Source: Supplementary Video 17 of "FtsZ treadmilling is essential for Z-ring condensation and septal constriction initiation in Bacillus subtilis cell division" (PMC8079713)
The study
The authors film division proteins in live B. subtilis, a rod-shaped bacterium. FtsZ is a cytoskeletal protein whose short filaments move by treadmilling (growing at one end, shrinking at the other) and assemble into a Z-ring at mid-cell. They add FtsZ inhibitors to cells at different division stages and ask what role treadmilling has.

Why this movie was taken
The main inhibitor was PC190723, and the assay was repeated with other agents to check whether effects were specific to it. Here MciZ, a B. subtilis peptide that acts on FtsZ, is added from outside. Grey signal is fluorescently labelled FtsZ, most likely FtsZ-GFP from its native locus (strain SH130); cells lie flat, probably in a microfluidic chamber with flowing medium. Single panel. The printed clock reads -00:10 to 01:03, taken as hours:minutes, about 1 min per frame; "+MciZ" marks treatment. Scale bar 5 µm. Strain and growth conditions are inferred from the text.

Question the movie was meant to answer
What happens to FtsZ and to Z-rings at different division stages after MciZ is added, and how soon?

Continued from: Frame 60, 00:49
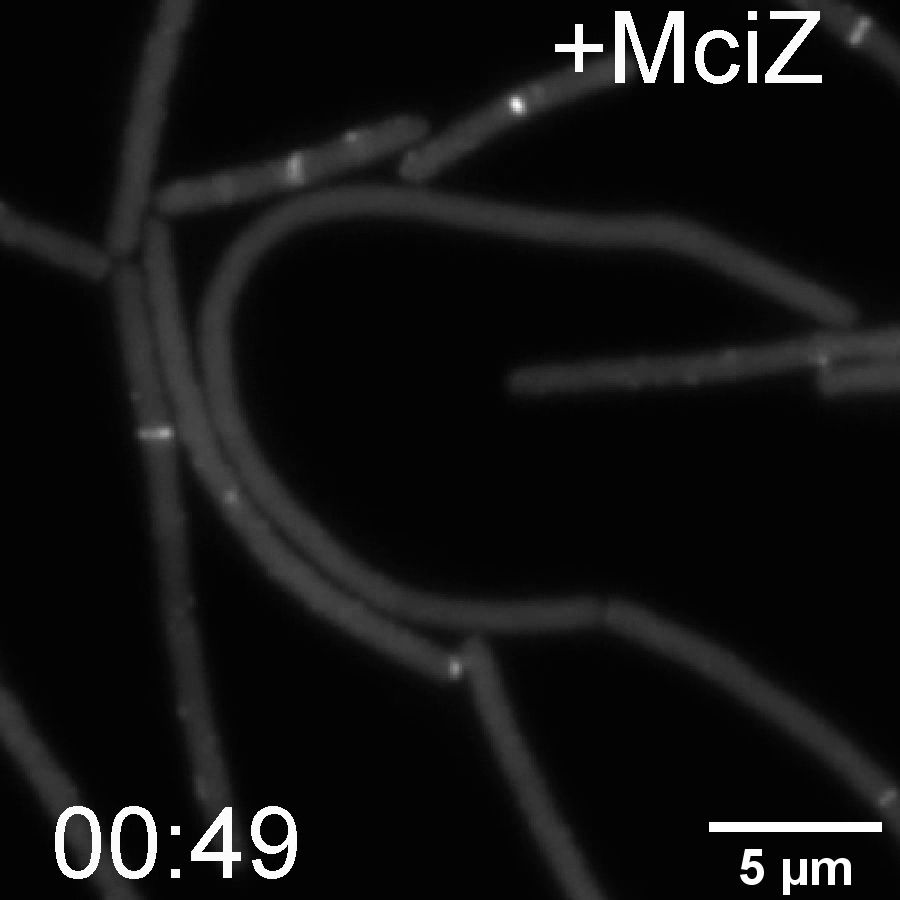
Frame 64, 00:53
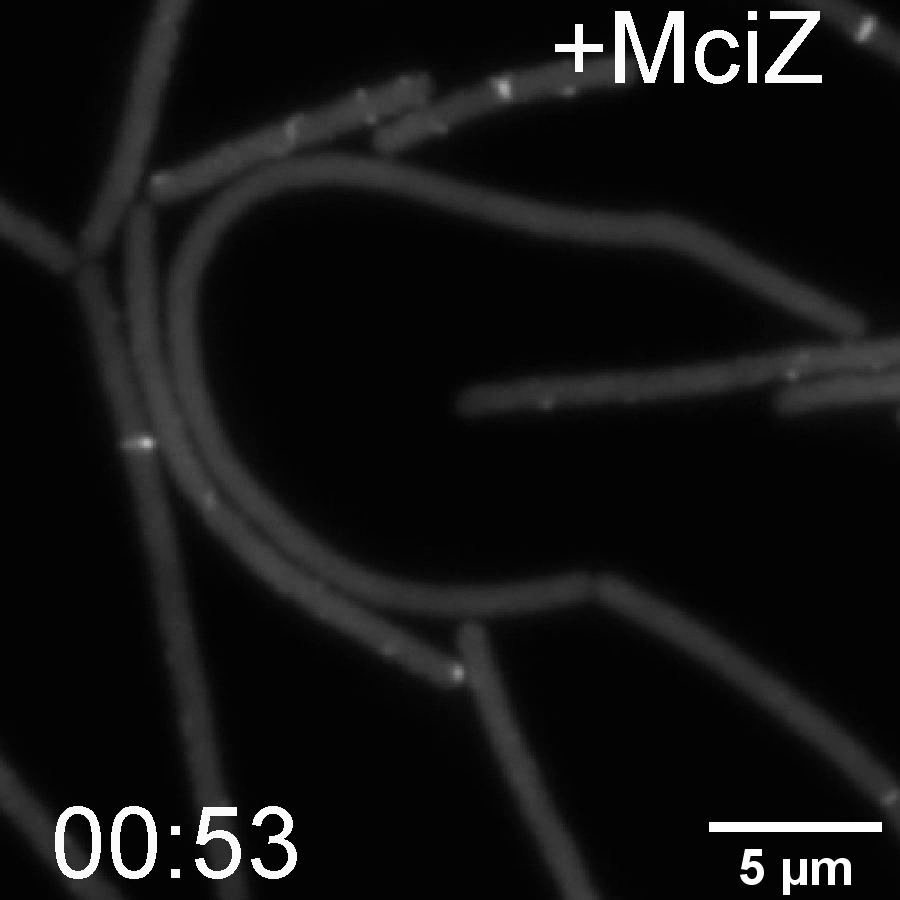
FtsZ can still polymerise under MciZ, but the filaments released around late septa now gather and disappear within about a minute instead of building rings. In the horizontal cell, septal FtsZ keeps dimming and alternates between a compact spot (00:50, 00:52) and a streak (00:49, 00:53), so it is still rearranging rather than spreading steadily outward. An oblique cluster forms in one daughter half at 00:50, is gone by 00:51, and is followed by small spots in both halves and at one pole. Before MciZ took hold, neighbouring daughters turned such clusters into bands. Capped filaments are probably too short-lived to condense, although slow, partial recovery of assembly cannot be excluded.

The neighbouring upper cell is entering the same phase: its compact spot weakens and small clusters appear on either side. The leftmost cell's ring still spans the cell but becomes brighter on one edge, so its FtsZ is redistributing, perhaps before constriction; tilt could contribute.

Elongation and cell separation continue: the horizontal cell lengthens by roughly 6%, and the gap at the long chain's FtsZ-free septum widens, supporting completed division there.

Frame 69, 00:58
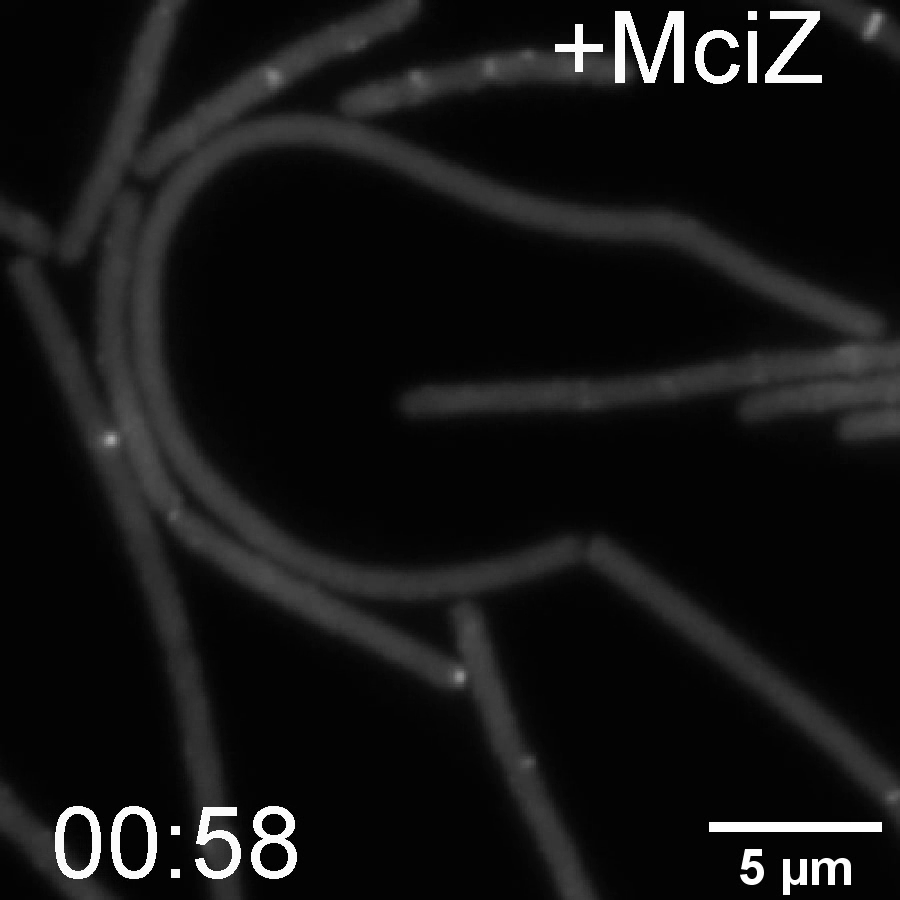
Under MciZ, the leftmost cell's surviving ring is losing its full-width form. Its FtsZ, still a cell-wide bar with one bright edge at 00:53, draws into a compact spot of about 0.35 µm by 00:55, then dims by 00:58. The spot lies off the cell's midline, toward the edge that brightened first. That could be a septum closing off-centre, or FtsZ lost from the opposite edge while one cluster survives. No waist is visible there yet, so constriction is plausible but not shown.

The shorter curved cell now has a narrow waist and kink at mid-cell, with a small FtsZ spot on it. This is where its ring narrowed and emptied earlier, so that septum was indeed closing while MciZ was present.

In the two upper cells, small FtsZ clusters flicker around the late septa, sometimes regaining brightness, but none becomes a new band. Assembly continues, yet capped filaments probably still fail to condense. Growth does not wait: the left-hand upper cell lengthens by about 8%, and the touching poles beside the leftmost cell pull apart.

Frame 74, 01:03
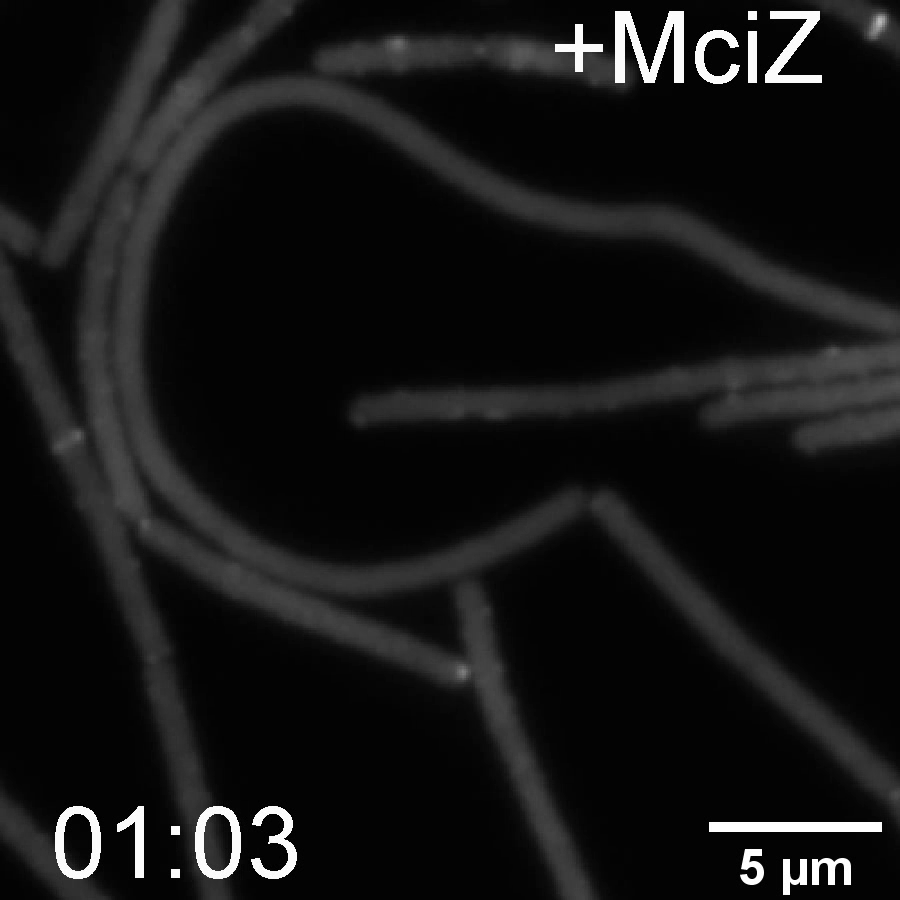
MciZ-treated cells are now losing FtsZ from one of the last visible division sites while still failing to build replacements. In the leftmost cell, the off-centre spot holds until 01:02, then at 01:03 gives way to a bar across the cell width with about half the signal. A fully closed septum does not reopen, so either the remaining filaments spread over the septal plane, as in the horizontal cell's flickering streak, or this ring never closed and the spot was one dense stretch of it. Rolling of the cell is also possible, and one final frame cannot show whether the change lasts.

In the two upper cells, small clusters keep appearing and vanishing from minute to minute without becoming lasting bands. FtsZ still polymerises, but capped filaments probably cannot persist long enough to condense. A bright bar in the cell at the far upper right endures, so clearance is incomplete.

The long curved cell stays ringless as its end advances to about 45 µm from its newest pole, so growth continues without new division sites, consistent with filamentation.

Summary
FtsZ filaments on the membrane exchange with a cytoplasmic pool, condense into a mid-cell ring and help direct septum building, so a young ring needs continual resupply. From -00:10 to 00:20 this cycle looks normal, apart from a brief dip at 00:00 that sister movies with other inhibitors share. Rings narrow to compact remnants and fade while new rings form in the daughters, even after the MciZ label appears. From about 00:21 to 00:25 FtsZ begins leaving loose patches and weak bands. The share of fluorescence held in rings and patches halves between 00:20 and 00:30 and is under a tenth of its earlier value by 00:50, as the diffuse haze brightens; filaments are therefore probably returning to the pool. Meanwhile dense rings shorten into bars or spots and several cells separate at finished septa. From 00:49 to 01:03 late septa shed short-lived clusters that never become lasting bands. Growth continues: one curved cell extends without a ring to about 45 µm by 01:03. MciZ is proposed to cap filament minus ends (PMC5045927), so filaments here probably persist too briefly to condense. The minute-scale frames do not resolve treadmilling or capping.

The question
The movie answers in large part. MciZ has little visible effect for about 20 minutes, then immature FtsZ assemblies disperse (00:25 to 00:40) and new rings stop appearing. In the sister movie with PC58, loose FtsZ is mostly lost within about 7 minutes of the switch, so slow entry of the peptide could explain the lag. Rings already constricting carry on: the right chain's ring narrows from full width at 00:10 to a dot at 00:40 and leaves a dark gap by 00:49, and the shorter curved cell's ring narrows from 00:22, empties by 00:43 and lies at a waist by 00:58. So the effect depends on stage, with early assemblies more sensitive. A similar split is known from *B. subtilis* whose FtsZ pool is depleted by ADEP: early rings disintegrate, while advanced ones finish (PMC7921118). The boundary is unclear, since the leftmost cell's weak ring filled in to full width between 00:36 and 00:45 and its fate is unsettled. Without a septal marker, an untreated control or a measure of MciZ inside cells, stage, rate and true response time remain uncertain.

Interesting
FtsZ responds unevenly between cells. By 00:40 the long curved cell is smooth, others stay speckled to 01:03, and one weak ring strengthens. They may differ in MciZ uptake or FtsZ level. The difference is clear, its cause is not. Fluorescent MciZ, or inducible MciZ expression with FtsZ quantified per cell, would test this.

An FtsZ spot stays on one new pole after separation, at nearly constant brightness from about 00:45 to 01:02 and weaker at 01:03, though loose FtsZ has dispersed elsewhere. Septal anchors such as SepF or EzrA might retain it. I am fairly sure of the persistence, but have one case. Photobleaching would show whether it exchanges subunits, and labelled anchors whether they remain.

FtsZ at late sites flickers between a compact spot and a dimmer streak across the cell (00:49 to 00:53 in the horizontal cell, 01:03 in the leftmost), often with short-lived clusters nearby. Filaments may keep rearranging on the septal face before release, or an unclosed ring may be filling unevenly. Confidence is low, because cell rolling could mimic it. Cells held upright, with a membrane dye and with or without MciZ, would separate these.

